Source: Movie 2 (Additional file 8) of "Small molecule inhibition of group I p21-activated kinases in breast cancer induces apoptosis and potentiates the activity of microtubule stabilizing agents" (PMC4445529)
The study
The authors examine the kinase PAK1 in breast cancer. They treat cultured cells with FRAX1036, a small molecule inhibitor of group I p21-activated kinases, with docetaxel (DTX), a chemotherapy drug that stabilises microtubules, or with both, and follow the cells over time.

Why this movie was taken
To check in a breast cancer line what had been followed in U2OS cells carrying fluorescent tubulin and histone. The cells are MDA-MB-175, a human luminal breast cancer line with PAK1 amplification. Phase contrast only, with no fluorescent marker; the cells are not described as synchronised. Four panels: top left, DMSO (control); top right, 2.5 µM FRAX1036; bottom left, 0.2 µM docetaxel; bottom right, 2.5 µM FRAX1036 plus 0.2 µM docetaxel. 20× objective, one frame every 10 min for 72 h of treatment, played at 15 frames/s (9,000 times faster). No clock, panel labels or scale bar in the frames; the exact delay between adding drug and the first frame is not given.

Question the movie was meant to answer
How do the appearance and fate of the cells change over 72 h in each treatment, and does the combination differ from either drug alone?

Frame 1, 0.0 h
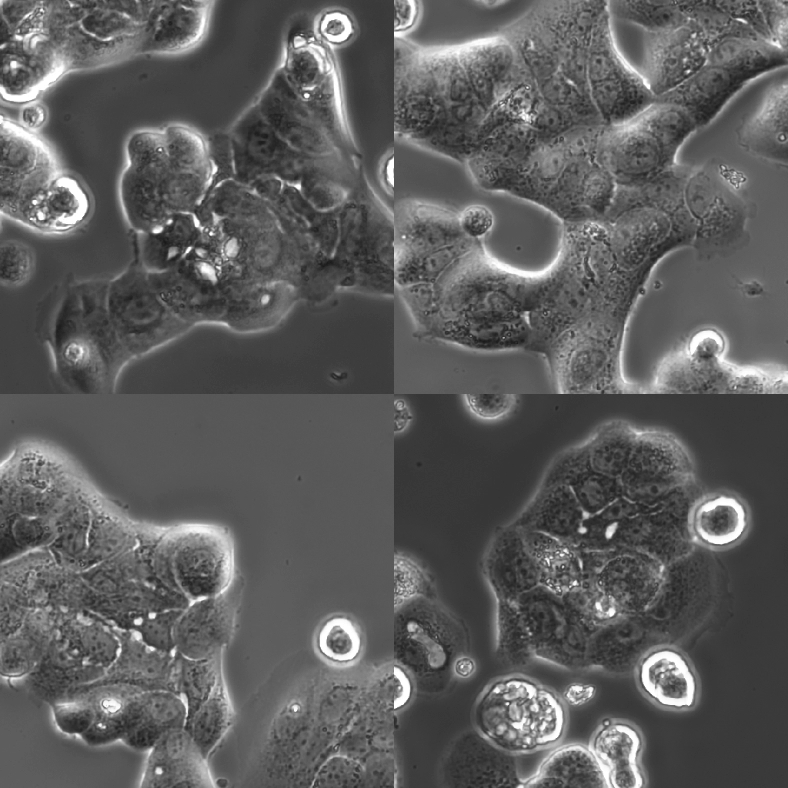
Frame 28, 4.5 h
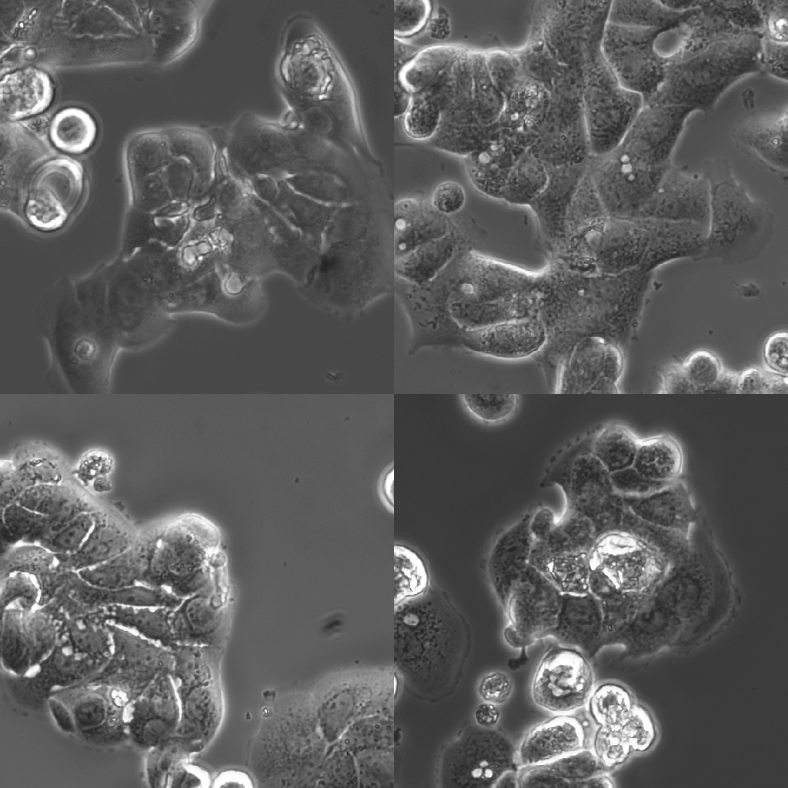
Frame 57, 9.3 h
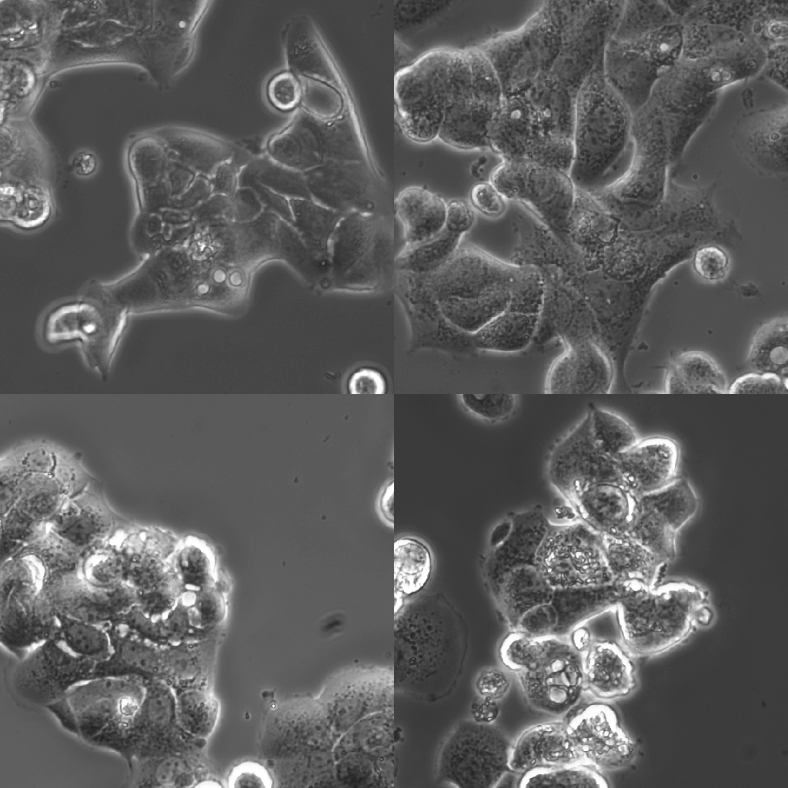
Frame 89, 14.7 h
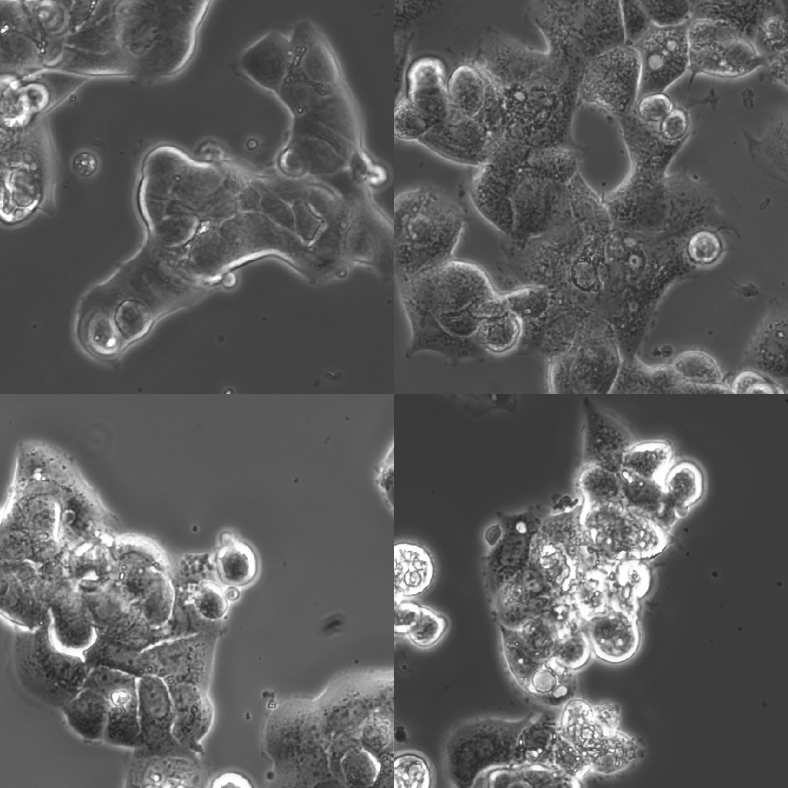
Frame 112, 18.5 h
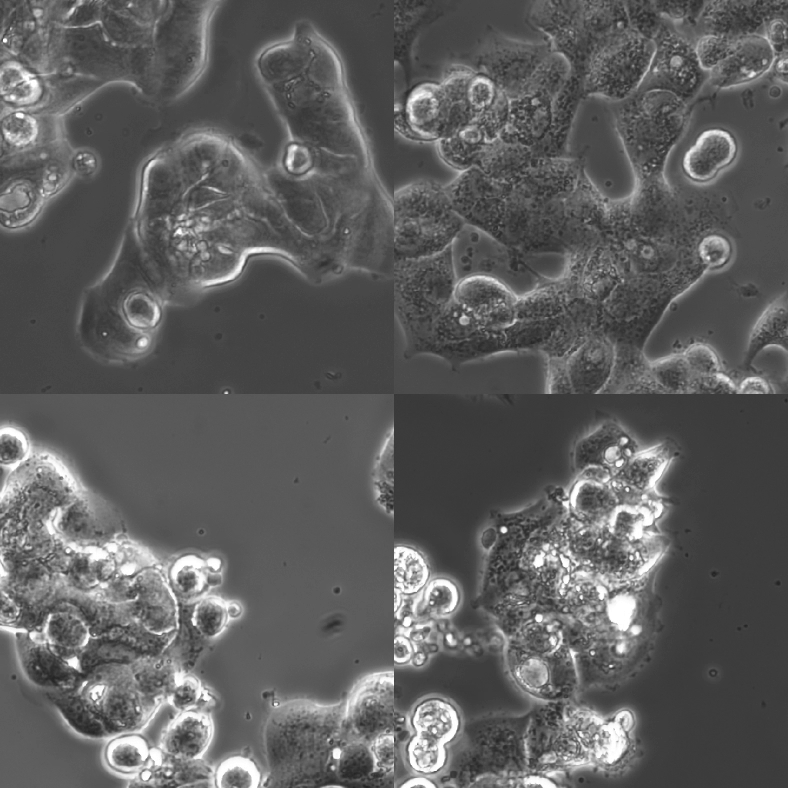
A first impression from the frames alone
More cells round up under docetaxel and the combination than visible divisions in control would suggest. Seen: in 72 h the notes find only one probable division in control (about 52-53 h) and one clear division under FRAX1036 (13.7-14.7 h). Many cells round up under docetaxel and the combination, some several at a time and some more than once. Established: mitotic arrest makes rounded cells accumulate by lengthening mitosis, but it cannot raise the rate of mitotic entry. Inference: if mitotic entry is as rare in the treated fields, much of the rounding may be interphase contraction or detachment. Flattening without daughters would then be respreading in many cases, not slippage. Crowded, short divisions in control may have been missed.

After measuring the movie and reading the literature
Control cell divisions were missed, not rare
Drug-treated breast cancer cells do look round far more often than control cells, but the control field holds at least 4 clear and 5 probable divisions rather than one, because they are quick and dim inside the cell sheet, so the mismatch is no evidence that docetaxel rounding is unrelated to division; whether the round cells are in fact dividing could not be tested.

What cannot be settled comes first: this movie has no chromosome marker, so nobody can say from it which round cells are in mitosis. What can be tested is the mismatch itself.

The first half of the observation holds, in one field per treatment. A detector of bright round cells gave 113 rounded-cell-hours in DMSO against 378, 292 and 341 in FRAX, docetaxel and the combination. Away from the edges, roundings of at least 5 h numbered 4, 22, 11 and 14. The ranking is lost at strict thresholds. U2OS shows a similar excess.

The second half fails. Screening the control every four frames, and candidates more closely, gave nine divisions against the one reported: four clear, two of them with a visible plate, and five probable. The cells divide inside the sheet, in about an hour, without a bright halo. Eight of nine stay below the detector's cut and the ninth just touches it, while two long-rounded docetaxel cells score 62-95. The first reader had allowed for exactly this bias.

Eleven interior docetaxel roundings of at least 5 h against four to nine control divisions need no great excess of mitotic entry, if arrest lasts 5-18 h as in U2OS. One docetaxel cell stayed round for about 10 h and flattened with no daughter seen, which fits slippage. The fate of the rest was not followed.

Several results point the other way. Nine divisions of 11 h give about 100 rounded-cell-hours, and four give 44, not 292. New docetaxel tracks have a median of 2.2 h. FRAX alone, under which U2OS cells complete mitosis, produces as much rounding. A crude look at U2OS found little green signal in 79% of docetaxel round objects, though uncalibrated. So much rounding of short or terminal kind is probably dying, dead or detached cells; contraction may add to it. Some combination neighbours retract together, but colony area shows nothing specific, as the control shrinks too.

Taxane-driven interphase rounding through GEF-H1 and RhoA is already published (PMC13751295), and the source paper already states that mitotic entry was hard to score here. The argument from rare division therefore fails, while its conclusion remains possible and untested. Figures 3 and 4 and the kinase table were examined; none counts divisions or roundings in this movie. The finding is mainly an undercount and deserves a low score.

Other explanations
1) Interphase contraction or detachment makes much of the docetaxel/combination rounding (the first reader's idea). For: total round cell-hours exceed what 9 (or 4) control divisions predict; FRAX rounds cells as much; stalked, blebbing, moving round cells in docetaxel (about frames 94-182); several combination neighbours retract between about frames 37 and 73; taxanes can activate RhoA in interphase. Against: the stated premise, that mitotic entry is rare, is not upheld; published rounding follows within about an hour, whereas docetaxel ring counts rise over 12-30 h; colony area stays flat in docetaxel over 24 h, and the control shrinks more than the combination early on. Mechanism untested. About 30% as the main cause of >=5 h rounding in docetaxel alone, 40% for a substantial share in the combination.
2) Dying cells and corpses inflate all counts. For: 2 of 11 interior long docetaxel tracks are still round at the end and 1 is static; caspase counts in MDA-MB-175 rise in FRAX and combination from about 12 h (Fig 3E). Against: at least one long docetaxel rounding ends in respreading. About 90% as a contributor; amount not measured.
3) Field differences (starting number, compactness, edge traffic): one field each; 4 of 15 long docetaxel tracks are at edges. About 40% as a contributor.
4) Contrast artefact: panels differ in background and the ranking depends on threshold, but the difference is plain by eye. About 10% as the main cause.

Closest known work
Nearest: PMC13751295 (opened at passages): taxanes release GEF-H1 and activate RhoA; paclitaxel (10 µM in the videos) causes fast rounding and blebbing, then slight respreading, in HT1080, MDA-MB-231 and 1205Lu; 100 nM docetaxel activates RhoA in HT1080. Same idea as the first reader's interpretation, with direct evidence; differs in line, timing and absence of a PAK inhibitor. 
PMC4445529 (source, opened): same movie, already says mitotic entry cannot be scored.
PMC13559774 (opened at passages): paclitaxel-driven NM2 contraction through GEF-H1/RhoA/ROCK in cancer cells.
PMC10165398 (opened at passages): interphase rounding on de-adhesion resembles mitotic rounding; HeLa, Accutase.
PMC3006339, PMC5717346 (abstracts only): slippage versus death; mitotic versus interphase taxane action.
What is left as new: nothing established; only the untested PAK-inhibitor plus docetaxel contraction.

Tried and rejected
First ring detector returned nothing; redone at half resolution. Candidate control events not scored as divisions: frames 50-80, 86-101, 216-246, 292-307, 338-353, 402-409. U2OS chromatin in round cells: 79% of docetaxel round objects, against 15% in DMSO, showed little green. Taken at face value this is against arrest being the main source of round objects, but the threshold is uncalibrated, focus differs and corpses are included, so it is not decisive. Colony area as a test of contraction: not specific. Fate of each long docetaxel rounding could not be viewed because the picture limit was reached; a numeric substitute only removed edge and static tracks. The U2OS movie has 105 repeated frames, at a regular spacing of 5 where listed, so its frame numbers are not exact times.

